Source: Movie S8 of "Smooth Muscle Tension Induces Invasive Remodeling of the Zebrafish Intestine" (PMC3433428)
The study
The authors use zebrafish meltdown (mlt) mutants, which carry a mutation in myosin heavy chain 11 (myh11), the gene for the main myosin of smooth muscle. They ask how the smooth muscle layer around the larval intestine affects the epithelium inside it.

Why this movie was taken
It is part of a set of live recordings comparing intestinal smooth muscle behaviour in mlt and wild-type larvae at 72 and 76 hours post-fertilization (hpf). This one is an mlt mutant at 76 hpf. Green is GFP in smooth muscle cells (sm22a promoter); red is mCherry in the intestinal epithelium (miR194 promoter), which also labels the pronephric duct. Single panel, sagittal confocal view, anterior to the left. In this view the intestine appears as two apposed epithelial layers with thin smooth muscle around them. For time-lapse, larvae were anaesthetised, embedded in agarose and kept at 28°C. 60 frames; 1 s of movie is 9 min of real time; frame interval and scale are not given.

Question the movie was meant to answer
Does the smooth muscle around the mutant intestine show any activity over time, of what kind, and does the shape of the intestine change or stay the same?

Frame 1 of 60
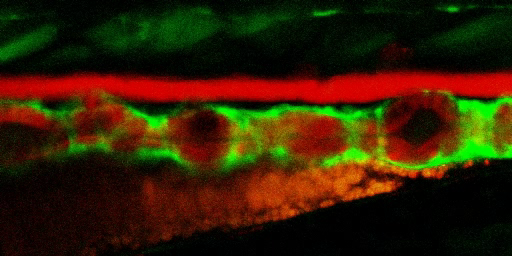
A 76 hpf meltdown larva's intestine is a tube of epithelium, labelled by miR194-driven mCherry, wrapped in smooth muscle carrying sm22a-driven GFP. It runs between the brightly mCherry-positive pronephric duct above and the yolk below. In smooth muscle generally, Ca2+-dependent phosphorylation of the myosin light chain lets Myh11 filaments pull on actin, and relaxation follows dephosphorylation. Around a gut, circumferentially arranged cells narrow the tube as they shorten. In wild type the muscle should be a thin sleeve around two apposed epithelial sheets. In mlt, the mutant Myh11 has constitutive ATPase activity that no longer depends on phosphorylation, predicted to hold the muscle in low-level tonic contraction (PMC4892660), so the movie asks whether this muscle is active and whether gut shape changes with it.

The tube is already badly deformed. The epithelium is split into rounded segments separated by necks where smooth muscle is thick and intensely GFP-positive, while the muscle thins to a fine rim over the bulges. The most prominent posterior segment encloses an open lumen, its wall still several cell widths thick. This beading fits local constriction that squeezes epithelium and luminal fluid into neighbouring segments. It could equally include epithelial invasion, because mlt epithelial cells are known to breach their basement membrane, enter the surrounding stroma and form large cysts in the posterior intestine (PMC4892660). One frame cannot separate active contraction from a fixed deformity, or tell a closed cyst from a pinched-off stretch of gut; GFP overlying the necks could partly be muscle seen en face.

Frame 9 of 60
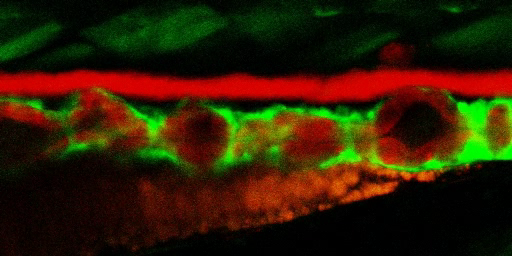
The mutant gut is still being remodelled: its posterior segment inflates and the muscle-filled neck behind it is squeezed along the gut. That segment's lumen enlarges steadily, by roughly a fifth to a half in section, more than its outer outline does. It spreads mainly into the thick headward-dorsal wall, while the roof under the duct keeps its thickness. The neck loses about a quarter of its length as epithelium closes in from both sides, but its diameter does not change, so this is not yet a tightening ring. Further forward, epithelium that bridged two segments gives way in this plane to a muscle-rich constriction, and the segment behind it rounds up.

The posterior parts of the gut also slide headward past the trunk muscle, further the nearer they lie to the tail, so the gut shortens by about 2% along its axis. No constriction opens again and no wave travels along the gut, which argues against a fixed deformity and fits slow, sustained contraction better than peristalsis. Probably, poorly relaxing muscle displaces fluid and cells into the bulges, although fluid secretion or epithelial invasion could contribute. The pronephric duct begins to arch over the bulge while staying nearly straight on either side, so the growth is real rather than a small focal shift.

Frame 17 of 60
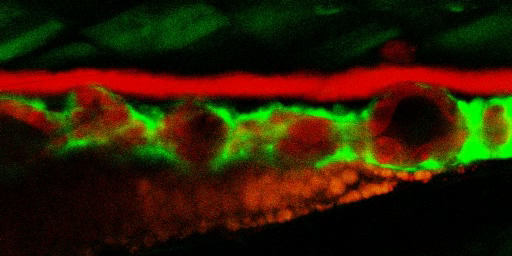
The mutant muscle stays contracted, and the gut keeps deforming slowly in the same direction. The posterior segment goes on inflating by small, steady steps, toward the head and the duct, and its lumen becomes larger and rounder; the roof under the duct has barely thinned so far, but the duct arches further over it. The epithelial folds at its anterior end still nearly touch, leaving only a narrow cleft toward the neck, so fluid is probably held in. Behind the segment, the GFP-rich neck shortens by about another eighth between the two bulges, still without narrowing.

Further forward, the next epithelial segment becomes slightly smaller and shifts toward the head. The growing bulge cannot be the whole cause, because the bulge behind the neck moves headward at least as far. The gut between is now nearly 3% shorter than at the start, against less than 1% for the duct and yolk, as if muscle tension were drawing it up along its length; in mlt-type mutants, constitutive contraction is reported to shorten the intestine (PMC4892660). The segment ahead of it loses its clean round outline, and GFP-positive muscle occupies more of the neck at its anterior side. mCherry fades somewhat in both epithelium and yolk, so dimming alone does not show that cells have been squeezed away. No neck relaxes and no contraction wave passes.

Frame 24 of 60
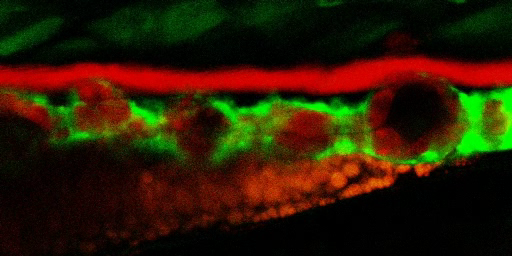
The mutant gut keeps deforming the same way, with muscle tone held and no neck relaxing. In the posterior segment the lumen enlarges gradually, mainly toward the dorsal side, and the dorsal epithelium thins between lumen and pronephric duct. The duct arches more over this bulge, as if pushed by it, but the whole posterior region also rises, so part of that lift is drift. The anterior folds stay nearly closed and the neck behind barely changes, consistent with fluid staying trapped while inflation continues.

Further forward, the epithelium just ahead of the next segment gives way to more GFP-positive muscle, leaving that segment more compact. A fine line along its middle continues into the neck behind it, probably the closed lumen between apposed apical surfaces. The segment ahead narrows and loses more mCherry-positive wall, while the most anterior one becomes rounder and lobed. Squeezing by sustained contraction could explain this, though cells leaving the focal plane could contribute.

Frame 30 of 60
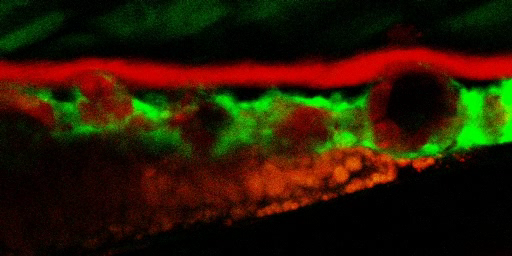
The mutant gut is slowing into a sustained contracted state, with smooth muscle holding the necks closed. The posterior lumen gains only a few percent, mostly in height, and its epithelial roof stays thin. The anterior folds still meet, so fluid is probably trapped, with inflation slowed as the stretched wall and surrounding tissue resist it. The GFP-rich neck behind changes its manner of deforming: it stops shortening along the gut and loses about a twentieth of its diameter, which is what tightening circular muscle would do, though a section moving off the tube's centre would also look narrower.

The whole region rises, but the duct rises more over the segment than on either side, so its arch steepens to about four-fifths of its own width. Part of that lift is therefore local, from the segment pressing or being carried up against the duct, and not just drift.

Further forward, the epithelial segments become dimmer and less sharply bounded, and the probable closed lumen is harder to follow. The nearby yolk keeps its signal, so these segments are probably leaving the best plane, although continued squeezing cannot be excluded. The persistent tone, without a relaxation phase or travelling wave, still favours tonic contraction over peristalsis.

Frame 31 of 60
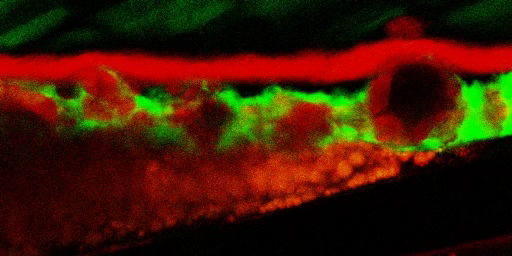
The mutant gut holds the same deformed shape, with no clear new contraction or relaxation. The recording itself changes here: mCherry brightens together in epithelium, duct and yolk while GFP stays level, so the reporter has not been switched up; this is most likely a change of detector or laser setting. It also explains why the duct looks thicker and the tissue above it clearer. Everything moves about five times further than in a usual step, so imaging was probably interrupted and some unrecorded time may have passed.

Across that break, the posterior lumen keeps nearly the same size and rounded shape. Its anterior epithelial folds still meet, and the GFP-rich neck behind it stays closed with almost the same length and diameter, so sustained tone and trapped fluid remain the likely state. The duct stays arched over the bulge.

Further forward, the epithelial segments look brighter and clearer in the same places, but that follows from the brighter mCherry channel. It therefore says nothing about why they dimmed before, and neither supports nor weakens continued squeezing.

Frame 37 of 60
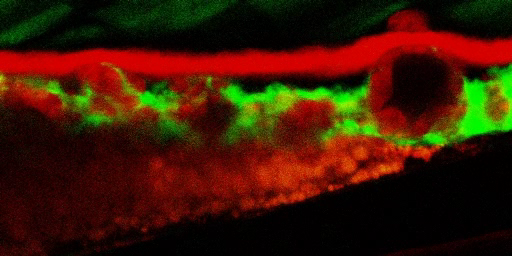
The mutant muscle keeps holding its contraction, and the gut still changes shape slowly. The GFP-rich neck behind the posterior segment narrows by about another twentieth in diameter while keeping its length, again as tightening circular muscle would do, unless the section is sliding off the middle of the tube.

The posterior segment rises more than the yolk, and the trunk muscle least of all, so drift explains only part of this. The duct is carried up over it and its arch approaches one duct width in height, with the thin epithelial roof and the duct moving as one. The lumen keeps nearly the same area, but epithelium occupies more of the ventral notch, so the cavity changes shape more than it grows. Trapped fluid may be pressing most on the weakest, dorsal wall while the ventral folds come together, but a slightly different section through a folded wall could look the same.

Further forward, the segments and constrictions keep their order, with slightly patchier GFP, and two neighbouring epithelial segments lie about 2% closer together. No neck reopens and no wave passes, so tonic contraction remains favoured, now close to a balance with the wall's resistance.

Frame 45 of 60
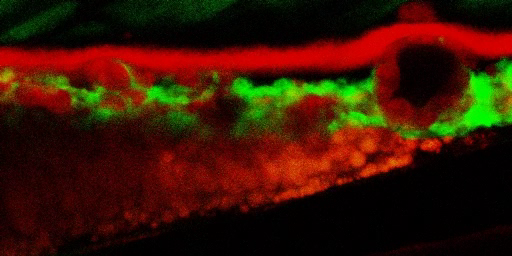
The mutant muscle keeps its contracted state, and most of this interval is a slow shift of the whole region. Gut, duct, the tissue above the duct and the yolk all move dorsally and toward the tail, as does the trunk muscle, so the gut contents are not being propelled. The posterior gut and the duct over it rise about half as much again as the yolk and trunk muscle, and the duct's arch grows to a full duct width, so a local lift or tilt of the posterior gut is added to the drift.

Beyond that shift, the posterior lumen broadens at most slightly toward the tail and its wall there looks thinner and dimmer, while the epithelial lobes on its anterior and ventral sides stay thick. Trapped fluid probably still stretches the wall unevenly, although a tilted optical plane could add to the asymmetry. The GFP-rich neck behind keeps nearly the same length but is again slightly narrower. Muscle beneath the segment looks somewhat thicker and more continuous with that neck, which could mean slight local shortening or simply more muscle in focus.

The forward segments keep their order, but two neighbours come another 3% closer. This is more than the duct or yolk shortens, so the muscle between them may still be drawing up. With no reopening or travelling wave, steady tone with minor residual deformation remains the best reading.

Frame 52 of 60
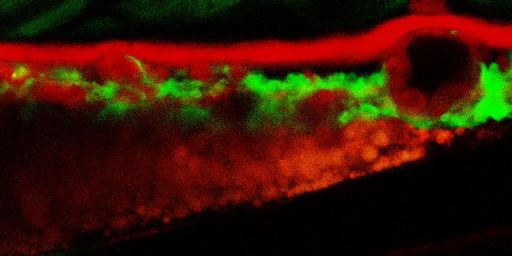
The mutant muscle holds the gut in its constricted form, with no relaxation or new squeeze in this interval. Gut, duct and yolk keep drifting together dorsally and toward the tail, and the muscle-bound necks and epithelial segments travel with them at nearly constant spacing. The GFP-rich neck behind the posterior segment keeps about the same width at its waist.

The posterior segment keeps its outer size and its thin roof under the duct. Inside, the epithelium on its ventral, tailward side gradually becomes brighter and more rounded, so two plump lobes now flank the ventral notch and round off the lumen's lower tailward corner. Sustained muscle tension below could be bunching this wall, but a drifting section through a lobe would look the same. It weakens the last note's suggestion of continuing stretch toward the tail, at least ventrally. Tonic contraction around probably trapped fluid remains the best reading, with inflation now stalled or nearly so.

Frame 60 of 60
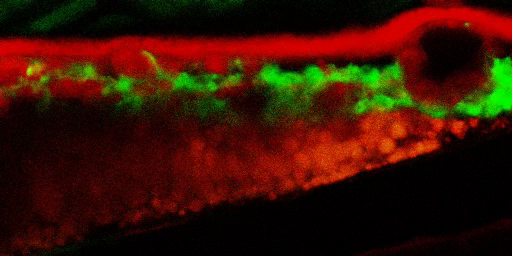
The mutant muscle ends the movie still contracted, with no relaxation or propagating wave. Necks and epithelial segments keep their order and spacing over this interval as they drift dorsally and tailward with the duct and yolk, the posterior segment rising fastest. The neck behind it is partly carried out of view, so its length can no longer be judged.

The posterior segment nearly keeps its outer size, but the two ventral lobes gradually merge, the notch between them fills, and the lumen floor rises, leaving a lumen up to a tenth smaller. Sustained tension could be bunching this epithelium, or a little fluid may have escaped. Since the lumen edge also blurs, a section moving toward the side of the cavity is at least as likely. Either way, there is no sign of further inflation.

Overall, this gut changed fastest early, as the posterior segment swelled and the neck behind it shortened along the gut. Slower changes followed: the neck narrowed by roughly a tenth, two forward segments drew closer, and the duct came to arch over the bulge by about its own width. Smooth, one-way change of this kind fits tonic contraction by a Myh11 motor that has lost its normal regulation, although brief twitches between frames would be missed and the movie does not measure motor activity.

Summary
Gut smooth muscle normally narrows the epithelial tube when Myh11 filaments pull on actin, then relaxes. At frame 1, this mutant gut is already beaded, with thick GFP-positive muscle at narrow necks and rounded epithelium between them. Remodelling is fastest by frame 17: the neck behind the posterior segment loses about a third of its length along the gut without narrowing, that segment's lumen widens, and the gut shortens by nearly 3% along its axis. The wall beneath the pronephric duct thins mainly between frames 17 and 24, and inflation levels off by about frame 30. Between frames 30 and 31 mCherry brightens everywhere and the tissue jumps about five ordinary steps, so recording was probably interrupted and its settings changed. Afterwards the region drifts dorsally and tailward, and slow changes continue: the posterior neck, which began to narrow after frame 24, ends roughly a tenth thinner, two forward segments end about 15% closer than at the start, and the duct arches over the bulge by about its own width. Late rounding of the posterior epithelium and a slightly smaller lumen may reflect a changing optical section.

Sustained muscle tension probably pushes fluid and epithelium into the segments until wall resistance balances it. The movie shows neither fluid flow nor force directly. Real times cannot be assigned to frames because the playback rate, needed to apply 9 min per movie second, is not given.

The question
The mutant muscle behaves as if tonically contracted: constrictions persist, change slowly and in one direction, none visibly reopens, and no contraction wave travels along the gut. The companion wild-type larva at 76 hpf looks different. Its lumen opens between successive frames, its wall position fluctuates more from frame to frame, and later much of its visible length narrows by about a quarter within roughly eight frames. The mutant gut changes shape, fastest between frames 1 and 17, but it remains beaded throughout. Slow tonic contraction is also what later work from the same group reports for mlt, whose myosin has constitutive ATPase activity (PMC4892660).

The movie answers the shape question clearly but the activity question only partly. Progressive change argues against a purely fixed deformity, but force is not measured. Fluid secretion could contribute, and so could epithelial invasion, which in mlt produces large posterior cysts (PMC4892660). Twitches could fall between frames: slow-wave-like movements in 4 dpf larvae run at about 1.4 cycles per minute (PMC8821699). Focal drift blurs the anterior segments, and one larva per genotype cannot establish the mutant effect.

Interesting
First, the posterior lumen grows more than its segment's outline early on, while the neck behind it shortens but keeps its diameter; the neck narrows only later, when inflation has nearly stopped. Tightening of that ring is therefore unlikely to have driven the early swelling. Muscle tension along the gut, squeezing elsewhere, or secretion into a closed-off compartment could. The order is fairly certain, its cause is not. Luminal dye, CFTR inhibition and myosin inhibition, imaged in three dimensions, would separate these sources.

Second, the forward muscle changes from fairly continuous bands in frame 1 to clumps by frames 45–60 as neighbouring segments draw together, and a fine GFP-positive strand lies beside an anterior epithelial segment. Muscle cells may be shortening or separating, or epithelium may be intruding between them. Confidence is low because of drift and fading; membrane-labelled mosaic muscle and basement-membrane staining in full volumes would test this.

Third, a rounded mCherry-positive body sits just above the duct near the posterior bulge and rises with it. It could be a corpuscle of Stannius, an endocrine gland extruded from the pronephric tubule that lies on top of it by about 50 hpf (PMC6250424). This is a guess from position; stc1 labelling in mutants and wild types would test it.

